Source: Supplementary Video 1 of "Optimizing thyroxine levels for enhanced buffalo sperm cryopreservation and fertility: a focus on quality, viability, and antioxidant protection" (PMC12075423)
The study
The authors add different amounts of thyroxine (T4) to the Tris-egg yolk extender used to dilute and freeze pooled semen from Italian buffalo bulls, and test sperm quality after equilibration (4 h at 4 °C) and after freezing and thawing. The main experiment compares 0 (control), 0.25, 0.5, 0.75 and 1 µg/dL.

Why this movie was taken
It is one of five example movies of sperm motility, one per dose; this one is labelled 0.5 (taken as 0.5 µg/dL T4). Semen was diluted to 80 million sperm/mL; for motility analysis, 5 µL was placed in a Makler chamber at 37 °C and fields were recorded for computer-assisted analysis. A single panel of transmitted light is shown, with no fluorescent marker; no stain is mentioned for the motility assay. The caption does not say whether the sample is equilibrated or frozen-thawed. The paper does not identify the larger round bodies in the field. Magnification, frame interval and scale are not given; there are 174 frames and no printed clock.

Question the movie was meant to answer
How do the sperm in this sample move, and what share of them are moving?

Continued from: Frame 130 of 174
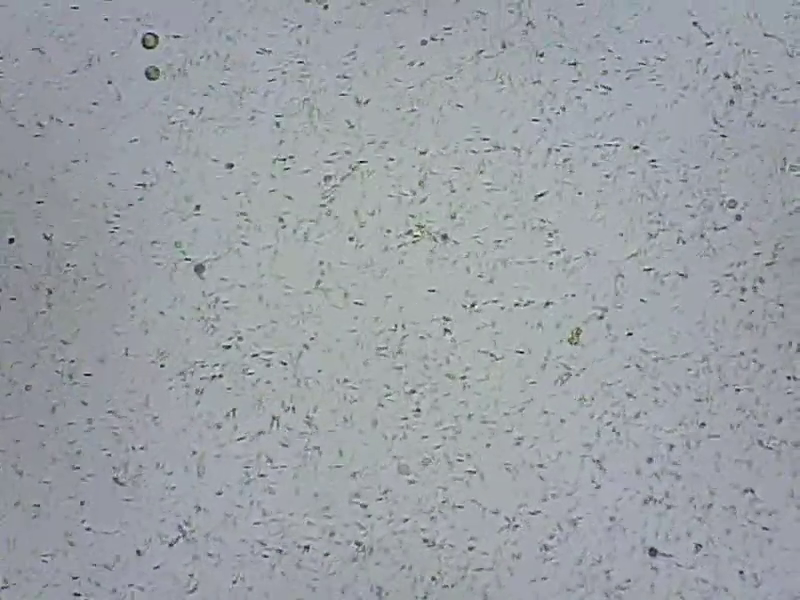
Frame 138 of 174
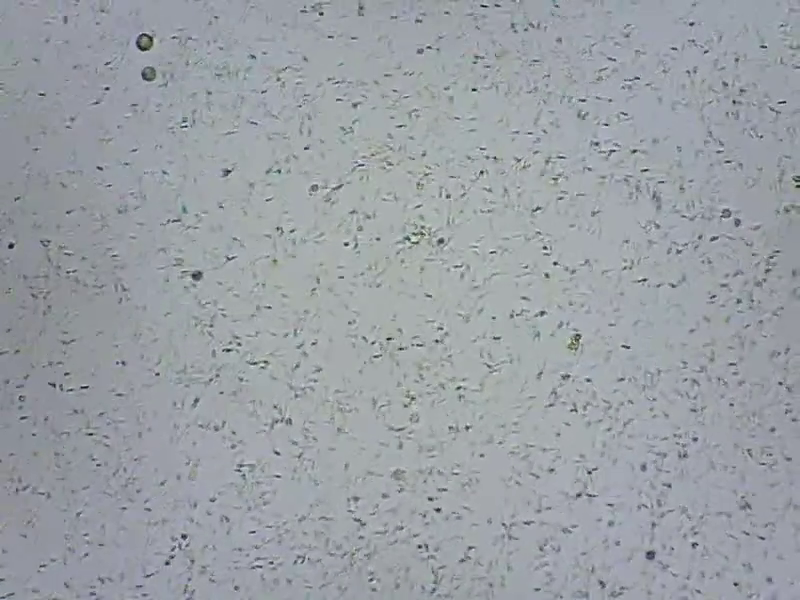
One sperm is clearly swimming. Above the large lower-right body, a dark head runs steadily toward the left edge, covering three to four head lengths in six frames and rising very slightly while its neighbours sink. Only a beating flagellum explains motion that is fast, straight and across the drift, so this cell's dynein has usable ATP. At about half a head length per frame it shows what a swimmer looks like here. Most heads that can be followed do nothing similar: more than four in ten persist through the interval and are carried together by about one head length.

The dark body beside the clump, which had paused, drifts down again almost twice as far as the clump, so it was not lastingly attached to the glass. If it is a sperm, it is still carried rather than progressing. The dark head well above the clump likewise creeps with the drift for most of the interval, then becomes hard to pick out.

A second granular mass, resembling the clump, enters at the right edge, fitting the drift toward the left. The upper-left pair now moves mainly sideways while the clump moves mainly down, so the currents differ in direction as well as speed. The motile share remains uncounted.

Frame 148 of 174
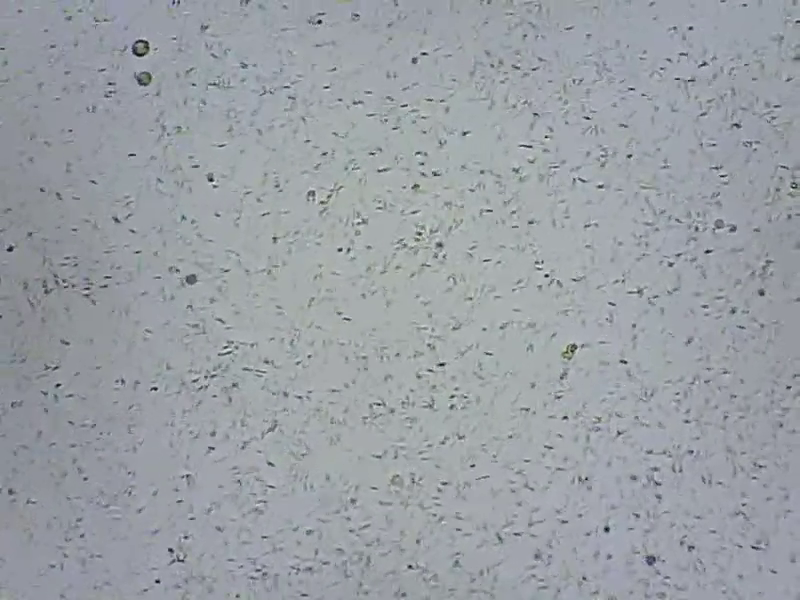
The sperm that was swimming above the large lower-right body continues toward the left edge, about another three head lengths in five frames, so its flagellum is still driving it steadily. Around it most heads that can be followed keep to the drift, moving down and toward the left edge by about a head length, as the clump does; nearly four in ten last the whole interval.

Between the clump and the pale round body near the right edge, a short row of dark heads holds much of its arrangement, sliding down and toward the left edge. These are probably non-progressive sperm, dead or beating ineffectively. The row loosens toward the end, but parts of it are still in place, so its cells need not have swum off.

The dark body beside the clump again moves down steadily, about one and a half times as far as the clump, so its earlier pause was brief. The pale body near the right edge outpaces its darker neighbour, and the line joining them turns; they are probably unattached, in locally different flow. The upper-left pair resumes its descent, so its mainly sideways motion was also temporary. The motile share remains uncounted.

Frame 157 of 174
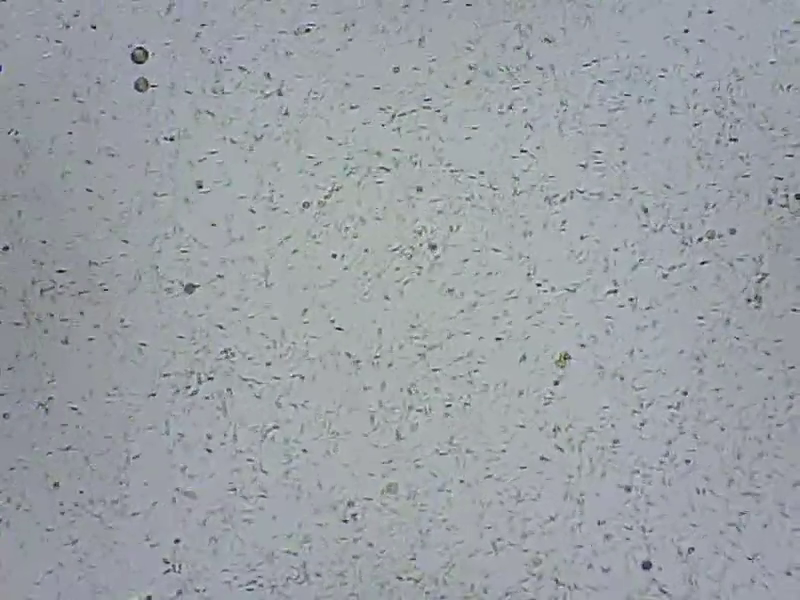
The sperm still move largely as a drifting layer: four in ten heads can be followed throughout, travelling about one head length down and toward the left edge, as the clump does. Marks lasting only a frame or two could be swimmers, but no share can be assigned to them.

Two round bodies, the left-of-centre one and the lower of the upper-left pair, each gain a short dark projection partway through, and it stays with them as they drift. These are probably sperm that ran into and stuck to them, though chance overlap or compression residue remain possible. A claw-shaped group of heads near the lower left holds together and drifts down with inert material, fitting a small cluster of non-progressive cells.

The pale body near the right edge sinks past its darker neighbour and the gap widens, which strengthens the case that they are unattached. The second granular mass moves down and slightly outward, so its entry is not good evidence for leftward drift there, as I suggested. The motile share remains uncounted.

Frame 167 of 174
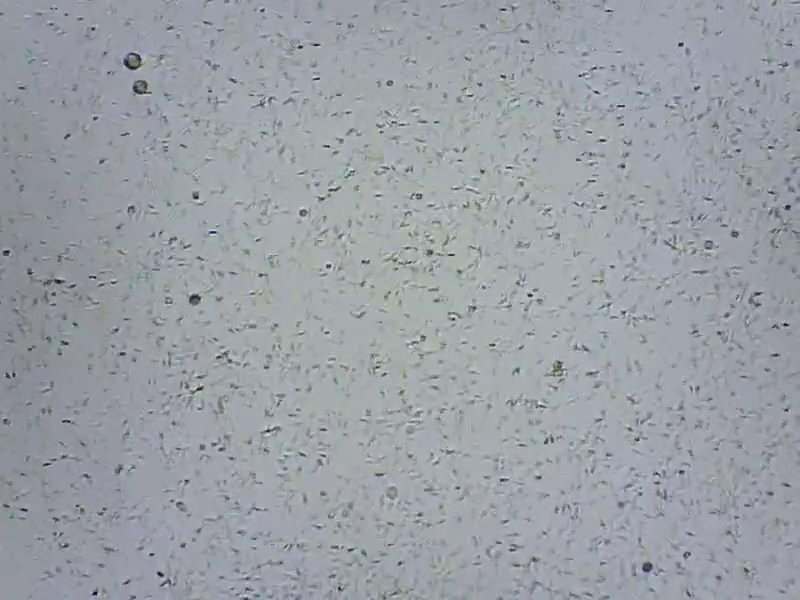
A sperm below and slightly left of centre is swimming: in the last five frames its dark head moves toward the left edge by about one and a half to two head lengths, faster sideways than the cells around it, which fits flagellar propulsion. Most heads that can be followed are instead carried down and slightly leftward by about one head length, together with the clump, and over a third persist throughout. The sharper, more redrawn pattern near the end is probably a compression refresh, not a burst of activity.

The left-of-centre round body loses its dark projection within a few frames, and the one on the lower of the upper-left pair has nearly gone. My reading of these as firmly stuck sperm was therefore too strong; brief contact, overlap or compression residue fits better.

The passive bodies still descend, but the upper-left body slides toward the left edge while the left-of-centre one moves the opposite way, and the lower-right body hardly shifts. Such divergence again needs local currents, perhaps partly stirred by flagella, as well as depth differences. The dark body beside the clump fades from view, so whether it was a sperm stays open, and the motile share remains uncounted.

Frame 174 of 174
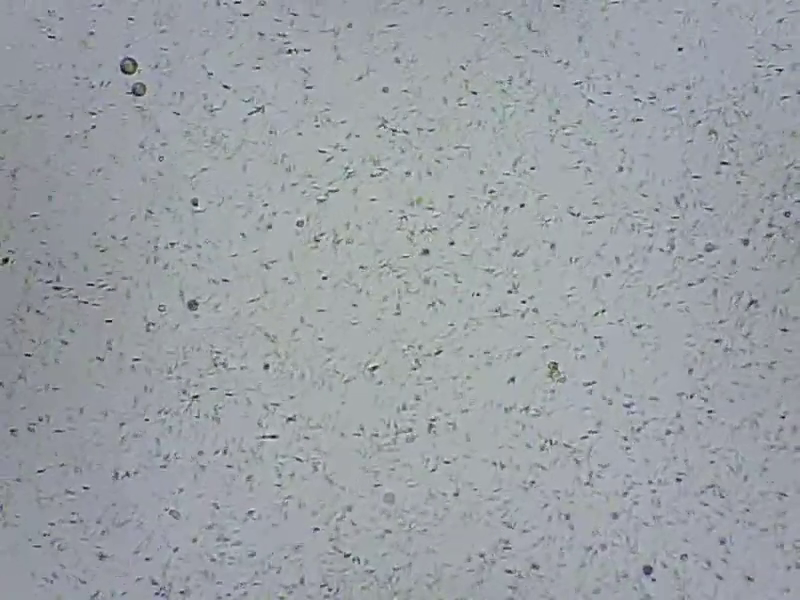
As the movie ends, the swimming sperm below and left of centre still makes headway toward the left edge, roughly two more head lengths, so its dynein still has usable ATP. Around it, most heads that can be followed are carried a little less than one head length down and toward the left edge, about four in ten of them through the whole interval. Without a time scale neither speed nor endurance can be stated.

A horizontal row of heads near the left edge remains recognisable and shifts only with the drift, so these are probably non-progressive cells, dead or alive.

The darker body near the right edge slides outward and down while its pale neighbour hardly moves, again favouring local currents. The lower of the upper-left pair has lost its projection, consistent with brief contact or overlap.

The sample thus contains some active swimmers and a large set of heads that move only with the fluid. Their true shares remain unmeasured, and one dose cannot reveal a thyroxine effect.

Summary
Each buffalo sperm is driven by its flagellum: dynein, fuelled by ATP from mitochondria and glycolysis, slides microtubules and bends the tail. In this sample most heads that can be followed do not visibly progress. From frame 1 to 174 they slide together down the field and slightly toward the left edge, about one head length every eight to ten frames. About two thirds of the head marks detected belong to cells that keep this path for at least eight frames. They could be dead, stuck together or beating ineffectively.

A few sperm swim across this drift. The clearest covers about half a head length per frame toward the left edge in frames 132–143; others appear in frames 18–26 and 162–173. So some cells keep usable ATP, although the real duration is unknown.

Passive bodies often diverged over short intervals, but the landmarks traceable from frame 1 to 174 all end lower and nearer the left edge. The heads usually move at least as far as the clump, so weak bulk flow dominates, with differences from depth or flagellar stirring. My ideas of glass attachment (frames 20 and 130) and firmly stuck sperm (frame 157) were not supported.

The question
The movie answers this partly. The commonest motion is passive drift; directed swimming is seen in a few cells, as in frames 132–143 and 162–173. Changing head patterns alone do not prove swimming, because drift, turning heads and compression also redraw them.

The motile share cannot be given. About one head mark in ten appears in a single frame only and may include fast swimmers, but it cannot be told from turning or unfocused heads, and crowding and compression hide continuous paths. Speed in real units and progressive motility cannot be measured without time and length scales. The control movie also shows many heads moving only with drift, but its density, focus and flow differ and the processing stage is unknown, so nothing follows about whether thyroxine helped.

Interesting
1. Many heads share a roughly sideways axis from frame 1 to 174, although drift here is mainly downward. The same axis dominates in the control and the other three dose movies, including ones with different drift, so neither thyroxine nor this flow is a likely cause. Chamber filling, camera readout or compression are candidates. Confidence in the pattern is high, in its cause low. Turning the chamber under the camera and recording uncompressed would test this.

2. Some drifting cells stay side by side (frames 20–37, 148 and 174). They may adhere through membrane or yolk components, or merely drift together. Bovine sperm swim in aligned clusters in viscoelastic fluid but individually in Newtonian fluid (PMC5466690); these groups do not advance, so they do not resemble such clusters. Confidence is high that they are not progressing, low that they adhere. Viability staining, high-speed tail imaging and gentle shear would separate these possibilities.

3. The two upper-left round bodies draw closer between frames 91 and 174, their spacing falling by about a third, while other inert bodies diverge briefly. Flow gradients or flagellar stirring could do this. Confidence is high in the approach, low in the cause. Tracer beads at known depths, compared with and without immobilised sperm, would test it; lipid and DNA stains would identify the bodies.

